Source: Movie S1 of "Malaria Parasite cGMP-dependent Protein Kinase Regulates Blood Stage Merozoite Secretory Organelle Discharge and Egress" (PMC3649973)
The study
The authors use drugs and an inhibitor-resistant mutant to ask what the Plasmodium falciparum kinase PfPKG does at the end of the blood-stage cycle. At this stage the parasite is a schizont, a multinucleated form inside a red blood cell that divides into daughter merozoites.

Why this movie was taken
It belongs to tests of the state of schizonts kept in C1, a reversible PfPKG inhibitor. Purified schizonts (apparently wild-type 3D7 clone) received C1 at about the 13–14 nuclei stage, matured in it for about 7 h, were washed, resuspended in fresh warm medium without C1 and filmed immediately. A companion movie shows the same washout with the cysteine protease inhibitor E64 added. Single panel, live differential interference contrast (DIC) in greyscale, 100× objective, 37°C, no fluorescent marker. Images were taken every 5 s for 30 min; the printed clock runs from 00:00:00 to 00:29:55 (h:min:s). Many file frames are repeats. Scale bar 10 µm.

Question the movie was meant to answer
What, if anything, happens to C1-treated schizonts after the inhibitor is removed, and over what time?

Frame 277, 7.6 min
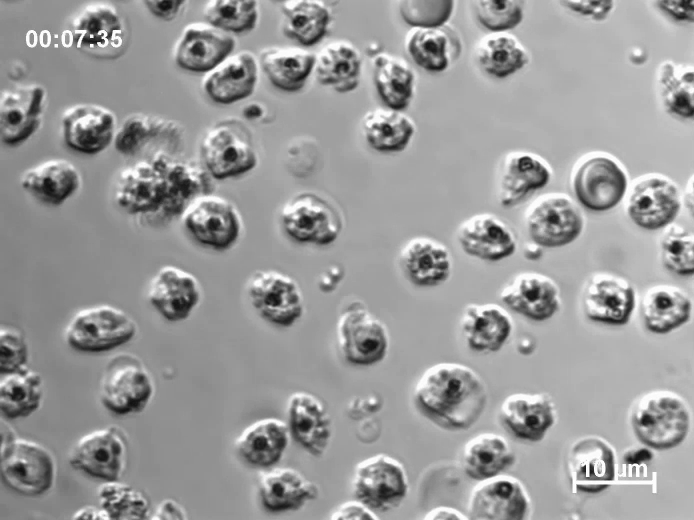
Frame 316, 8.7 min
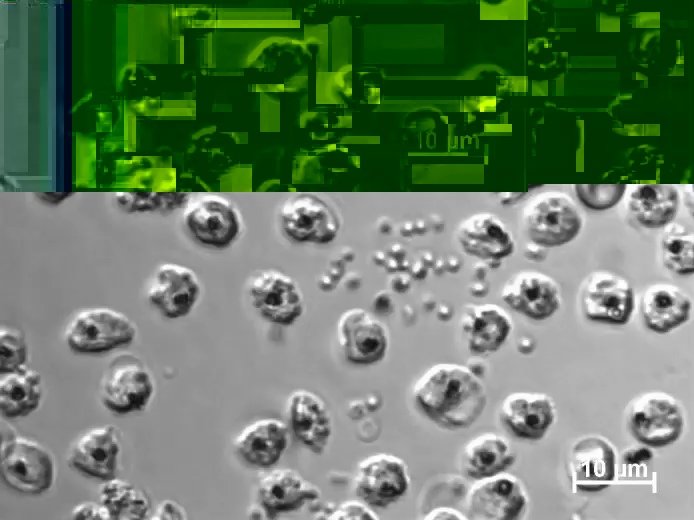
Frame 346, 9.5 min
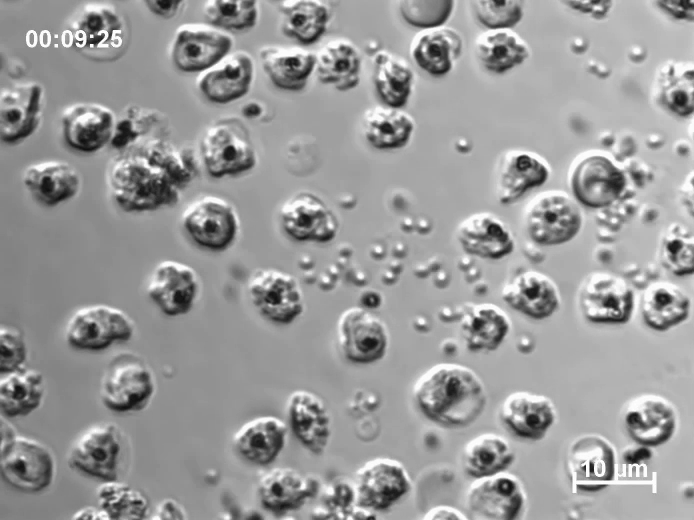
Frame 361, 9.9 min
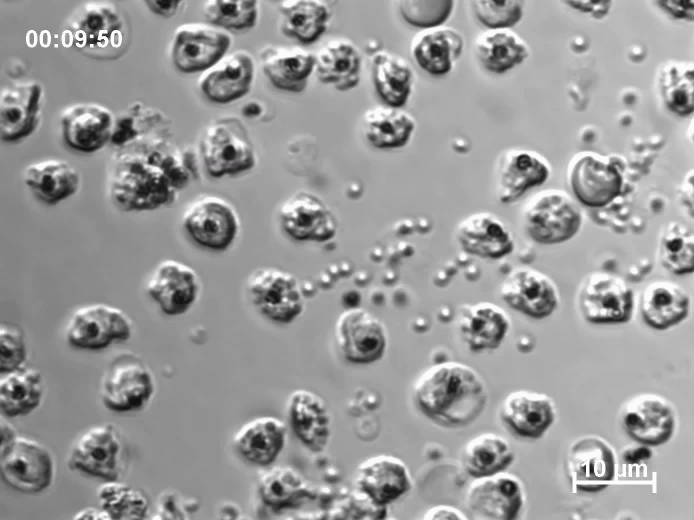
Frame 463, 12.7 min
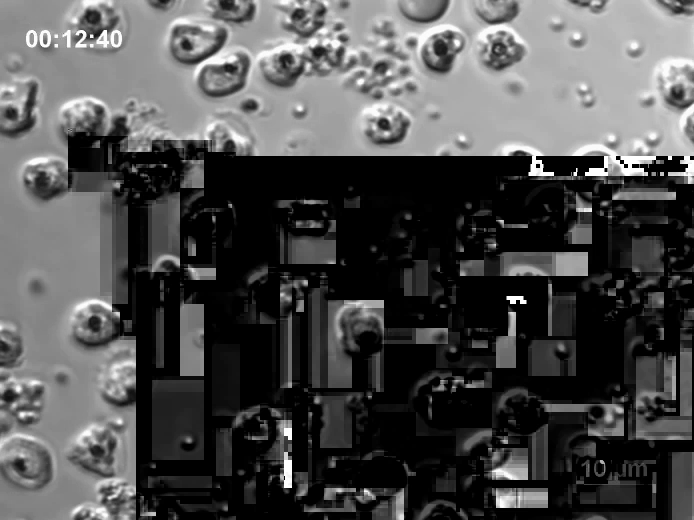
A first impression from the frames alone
Abrupt rounding is followed by rupture after anything from seconds to about 18 minutes. Seen: the mid-field schizont becomes a rosette by about 7:30 and bursts at 7:45-7:55. At nearly the same time (between 6:40 and 7:35) the pointed schizont by the clump rounds, then becomes a smooth sphere, but ruptures only after 25:45. The left-hand schizont is elongated and notched at 11:55, nearly round at 12:40, and gone only at about 26:15. Known: in other work vacuole rounding comes shortly before membrane rupture. Inference: rounding may be an early PfPKG-dependent step separable from the final membrane failure, with most cell-to-cell variation falling between them. Host volume change or a rotating cell could also explain the shapes.

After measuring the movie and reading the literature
Two different shape changes before malaria parasites burst out
What looked like one "rounding" step with a variable delay is two changes: a sudden loosening into separate daughter parasites seconds before bursting, and a slow smoothing of the whole infected cell, clear in only two cells, 13 to 18 minutes before they burst.

A malaria schizont leaves through two membranes, the vacuole and the host cell membrane. The first reader proposed that C1-released schizonts round abruptly and then wait seconds to 18 minutes before bursting, making rounding an early PfPKG step. The decisive tests cannot be run: no movie keeps C1 on and no membrane is marked.

The abrupt change holds in one of the three named cells. The mid-field cell is irregular at 07:20, a rosette of separate merozoites at 07:30, and opening at 07:45; frame-to-frame similarity drops from 0.995 to 0.80. Among 33 tracked cells, four show such a step clearly and about five less clearly; at least five burst with none sampled, although corrupted gaps may hide it.

The other two named cells round gradually. The clump cell loses its point over about five minutes with no sudden step. The left cell's axis ratio falls from 1.37 to about 1.16-1.19 over roughly four minutes. They burst about 18 and 13 minutes later. These delays are real, but they do not follow the same kind of event as in the mid-field cell.

I infer that a seconds-long terminal loosening was pooled with slow smoothing of the outer outline. That outline, 5.4-5.8 um across, is larger than the 4.3 um published for rounded vacuoles, though DIC halo weakens the comparison. In the clump cell, release from debris may contribute.

Sustained roundness is not special to washout. It was scored in 3/29 cells in S1, 3/32 with E64, 2/18 untreated and 6/21 with zaprinast. Several hits are tracking failures; in S1 only the left cell is a valid case and the clump cell was missed. Some round schizonts in S3 and S4 remain intact. Marked falls in axis ratio occurred in 8/28, 6/32 and 7/24 cells of S1-S3, with rises in 3, 6 and 7: at most a weak lean towards rounding in S1.

The source paper reports egress fractions and protein processing. Figure 2D, the blot of this washout, and Figures 3 and 4 contain no shape timing. The general idea is already published: after C1 washout the vacuole rounds about 8 minutes before egress, ruptures within about a minute, and the host bursts about 7 minutes later, with similar stages elsewhere.

Conclusion: real shape changes, but the single-step reading fails and the principle is known. What remains is two cells with long delays and no proof of which membrane rounded.

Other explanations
1. One PfPKG-dependent rounding step with variable delay (first reader), about 10%. For: vacuole rounding before rupture is established. Against: sudden in 1 of 3 named cells, gradual in 2; round schizonts also in S3/S4 and shape change in S2. Needed: +C1 movie, resistant mutant, vacuole marker; none available.
2. Slow vacuole rounding with late rupture in the two cells, about 15%. For: published rounding-to-egress averages about 8 min with spread, so 13 min is not extreme; 18 min would be in the tail. Against: no vacuole boundary resolved.
3. Mechanical release from the clump, a contributor in the clump cell only (about 35% for that cell). Against: left cell has no such contact.
4. Slow tilt, about 15% as a contributor. Against a flip: pigment stays central and change is gradual. Not testable in single-plane DIC.
5. Osmotic or temperature recovery after resuspension: plausible, untested.
6. Codec artefact: rejected for the shapes (many clean frames), but it hides 25:45-26:05 in the clump cell.
(Rivals 2-5 can act inside the best explanation; the figures do not add to 100%.)

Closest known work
Nearest, opened: PMC13183284. Also C1 washout. Vacuole goes irregular to rounded about 8 min before egress; rounding to vacuole rupture 53.9+/-5.3 s at 30 s intervals (26+/-6.7 s at 2 s intervals); vacuole rupture to egress 446+/-25 s (n=74). Same: rounding, then delayed host rupture after C1 removal, with variation. Differs: membrane reporter; here DIC outline only. Left as new: at most two cells whose outline rounded 13 and 18 min before rupture.
PMC11731718 (opened): irregular vacuole about 12 min, rounding under 2 min, about 6 min from vacuole rupture to release; rounding is the calcium-dependent step triggered by egress inducers.
PMC3564835 (opened): DIC "flower" shape stage lasting 6.8+/-0.6 min (n=55), blocked by BAPTA. Differs: no C1 washout in the passages read.
PMC6368063 ("Rounding precedes rupture and breakdown of vacuolar membranes minutes before malaria parasite egress", seen as a reference) and PMC3541015: not openly available, so not read.

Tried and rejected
First polar-contour run gave no output, simplified in a check. Its contour missed the left cell's tip early, so a mask was used there. Masks for the clump cell include clump material before frame 283, and all masks fail after about frame 561. Self-correlation gave false egress times for cells 6, 9 and 10. The cross-movie axis-ratio test timed out before S4; a roundness-run test replaced it for all four movies, but it missed the clump cell, includes lost tracks and a red cell, and measured only 18 of 29 in S3. Rejected: that the mid-field and clump cells round in the same abrupt way at 6:40-7:35. Corrected from the first draft: PMC3564835 was said to compare E64/C1, which I had not read there; the clock times are now read directly.

